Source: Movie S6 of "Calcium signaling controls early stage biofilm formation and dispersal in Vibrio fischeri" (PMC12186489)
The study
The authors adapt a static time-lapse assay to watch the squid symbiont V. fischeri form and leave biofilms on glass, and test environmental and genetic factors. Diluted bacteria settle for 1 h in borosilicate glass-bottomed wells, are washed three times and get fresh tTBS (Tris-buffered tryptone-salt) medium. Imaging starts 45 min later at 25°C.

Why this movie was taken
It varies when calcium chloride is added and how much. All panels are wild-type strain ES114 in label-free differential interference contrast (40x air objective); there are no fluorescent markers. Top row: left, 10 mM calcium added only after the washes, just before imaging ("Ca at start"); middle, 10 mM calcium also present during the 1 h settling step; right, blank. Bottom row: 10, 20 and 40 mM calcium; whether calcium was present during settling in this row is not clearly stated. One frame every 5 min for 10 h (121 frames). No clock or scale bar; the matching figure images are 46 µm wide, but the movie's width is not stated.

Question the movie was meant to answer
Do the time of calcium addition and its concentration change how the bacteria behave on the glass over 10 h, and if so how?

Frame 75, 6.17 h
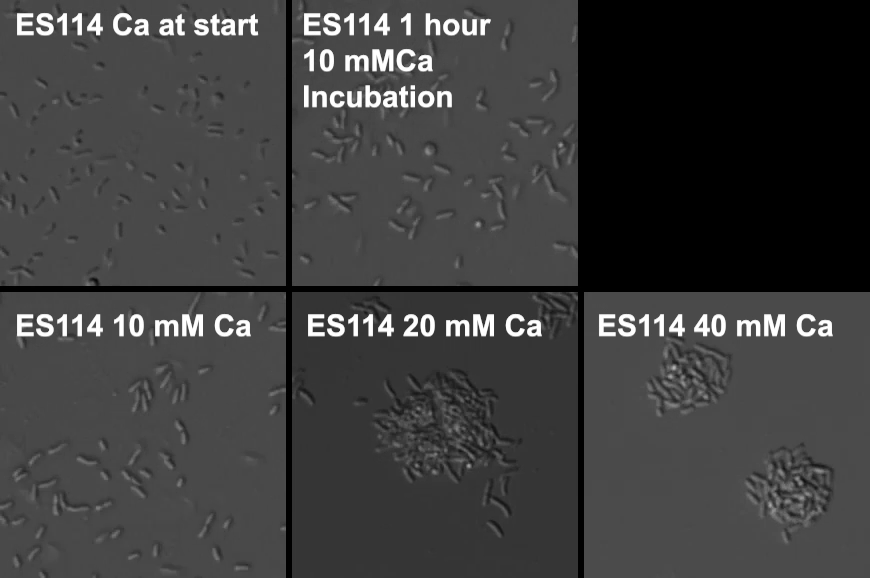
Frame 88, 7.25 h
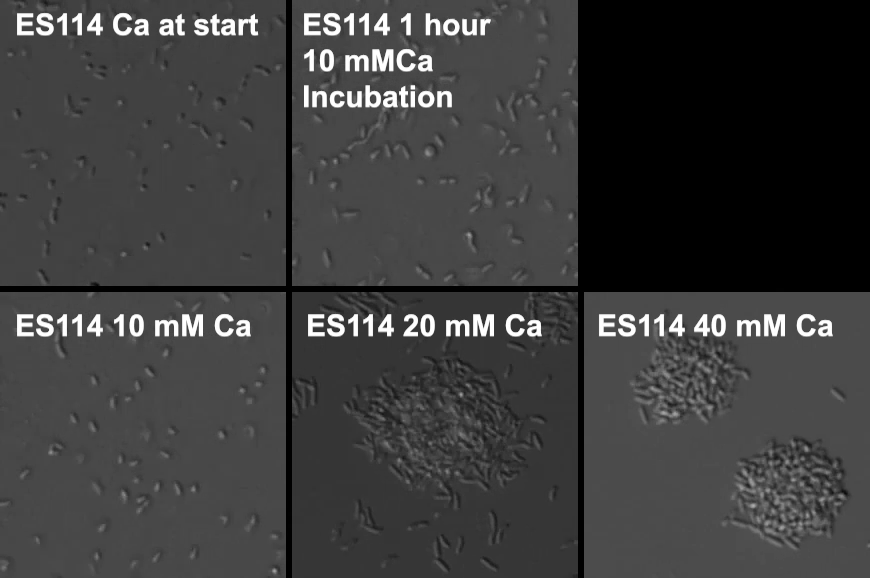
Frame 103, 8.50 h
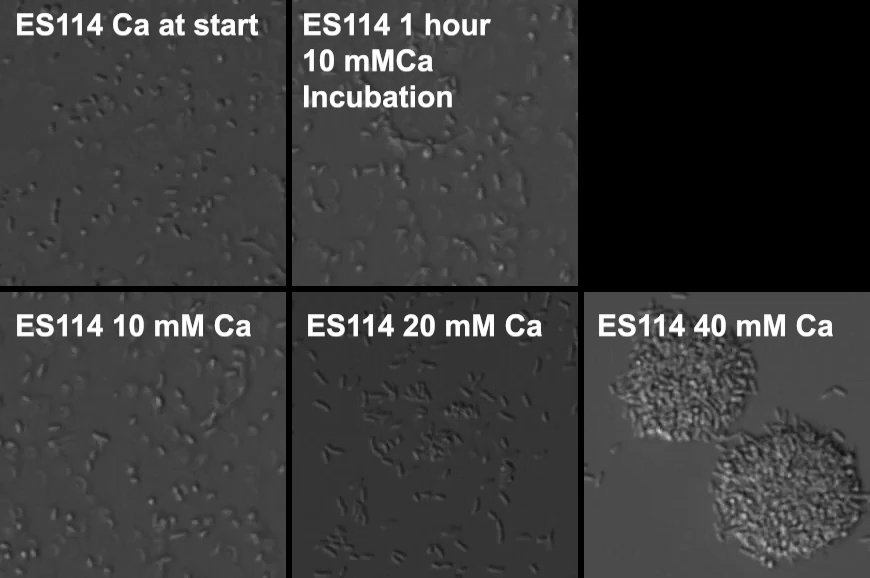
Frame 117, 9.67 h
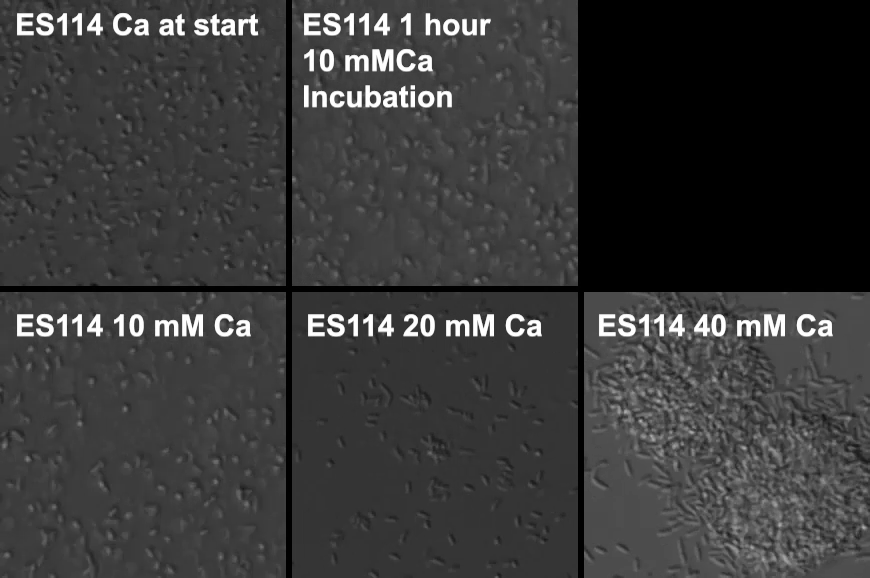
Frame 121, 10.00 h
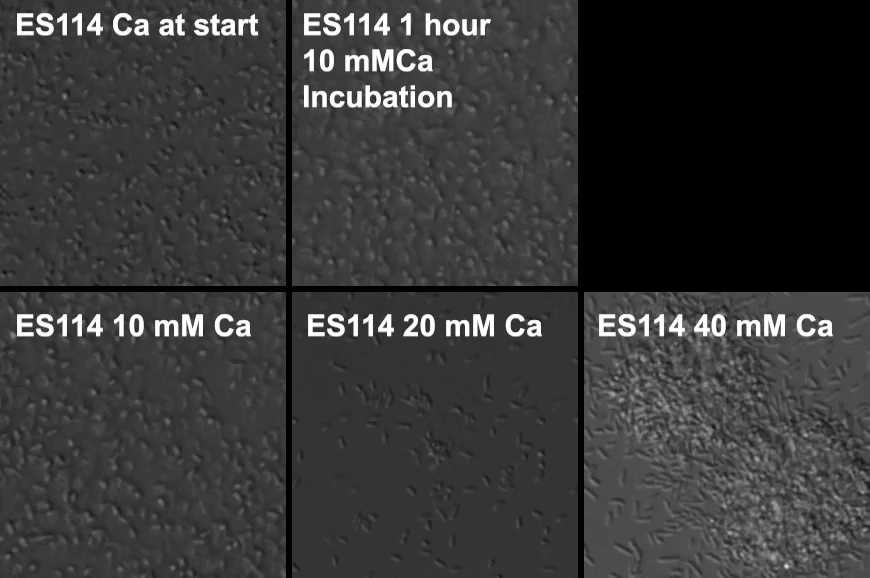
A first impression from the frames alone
The 20 mM clone empties from its centre and leaves a ring, the reverse of 40 mM. Seen: the crowded centre of the 20 mM clone becomes uneven near 7.1-7.4 h, then thins. At about 8.0-8.25 h many of the remaining rods lie in a broken ring around a sparse middle with a small residual cluster. At 40 mM the rim frays first and the core stays crowded. Inference: oldest or most oxygen-starved central cells may lose adhesion first at 20 mM, as in the central hollowing known from other bacterial biofilms. Alternatively only upper-layer cells leave first, which would thin the centre because that is where layers overlap. The spatial order differs with dose and the background does not explain it.

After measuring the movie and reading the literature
The 20 mM clone does not hollow out
In the one clump filmed in 20 mM calcium, the piled-up middle flattens early as the bacteria let go of the glass, but the middle stays the best covered part until almost everything has gone, so it does not empty from the centre outwards.

Two tests that the first reader's claim needs cannot be run: counting cells layer by layer, and following replicate wild-type 20 mM clones. The evidence is one filmed clone, plus hourly stills of another in Fig 6C. Within that limit, the claim of a clone that empties from its centre is not supported.

The thinning is real. The stacked middle turns patchy at 7.1-7.6 h, and by 8 h most rods have gone, leaving a cluster near the centre, a second clump, a patch at upper left and scattered rods. But the core remained the best covered zone until about frame 109, when all zones were nearly equal. At frame 97 the rim, middle and core were 0.40, 0.50 and 0.58 covered. The measure can see a hollow: erasing the core artificially gives 0.03. Random removal of half the clone gives 0.42, 0.48 and 0.52, close to what was seen. No radial order is needed.

Some measurements point the other way. Centre contrast reached half-loss at frame 90, before the outer zones. Coverage was lost edge-first at a loose threshold, together at a stricter one, and centre-first by one or two frames at the strictest. Stacked cells would behave this way: flattening the pile lowers contrast while the bottom layer still covers the glass. That is inference. The 40 mM centre also lost contrast with coverage complete, though it later recovered.

The ring is weak. It surrounds an occupied centre, is uneven, and lies between the 95th and 99th percentiles of randomly placed rings. Its coverage rose after frame 98 and its pixels turned over more than the core's, so part of it is new or moved cells.

The contrast with 40 mM compares stages. The 20 mM rim frays while its core is intact, and the 40 mM film stops at early fraying. In both 10 mM wild-type clones measured, the core ended sparser than the rim (2 of 2), so mild late central thinning is not a mark of 20 mM.

The paper plots total area, not radius. Its other 20 mM clone has a covered middle and loose rim at 8 h. The nearest published work, in V. cholerae, found early peripheral loss and a retained core; central voids are described for P. aeruginosa. Oxygen, cell age and adhesion are untested here, and nothing new is established. Confocal stacks of several clones would settle the layer question.

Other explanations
Probabilities are for the main cause.

1) True inside-out release by old or oxygen-starved cells (about 7%). For: contrast falls first at the centre; centre-first at threshold 7. Against: core coverage is highest to about frame 109; a deliberately erased core would read .03; a central cluster persists past 9 h; the Fig 6C clone keeps its middle. Nothing reports oxygen, age or cyclic-di-GMP.

2) Outside-in release with a retained core, as in V. cholerae (about 13%). For: half-loss 94 at the edge, 98 at the centre (threshold 3). Against: random removal reproduces the rim-to-core gradient, and the order vanishes at threshold 5.

3) Calcium dose reverses the spatial order (about 3%). For: 40 mM frays at its rim with a crowded core. Against: the 20 mM rim frays too, .93 to .76 while core stays .98 to .97 (frames 86-90); the 40 mM record stops at early fraying. At late stages it is the two 10 mM clones, not the 20 mM clone, that have the sparser core.

4) Focus or illumination artefact (about 2%). Brightness jumps at frames 90 and 95, but rods stay sharp and visibly leave.

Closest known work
Nearest: PMC11627390 (opened, passages read), V. cholerae dispersal at single-cell resolution. It tests inside-out, outside-in and random orders and finds loss starting at the periphery, then near random, with about 25% of cells retained and enriched in the core. Same: static Vibrio biofilms, retained core cells. Different: 3D fluorescence, matrix-rich biofilms, no calcium series. Left as new here: nothing established; at most an unmeasured layer order in V. fischeri.

PMC10746223 (opened, passages read): P. aeruginosa native dispersion leaves central voids in microcolonies after days under flow. Same idea as the first reader's; different in species, time scale and retained shell.

PMC8576532 (abstract only, not opened): calcium raises cyclic-di-GMP through CasA in V. fischeri; context only.

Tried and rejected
Discarded: a first mask that leaked over most of the panel (40,165 px); a first script that failed on import.

Ring against random centres: above the 95th percentile, below the 99th, with overlapping nulls; not accepted as a ring. Threshold, smoothing and 60 jittered centres: the loss order is not robust.

Synthetic controls: erased core, erased rim and random removal.

Comparators measured with the same zones: 10 mM in this movie ends .40/.37/.22 (frame 72) and ES114 10 mM in Movie S8 ends .37/.40/.29 (frame 68), both core-poor; new arrivals and neighbouring cells may fill their rims. MB13B2 dips to .78/.93/.90 at frame 69 and refills; ES213 flattens with coverage kept (.97/.96/.99). casA strains keep a dense core by eye. Movies S2-S5 and S7 were not opened; their legends list no 20 mM condition.

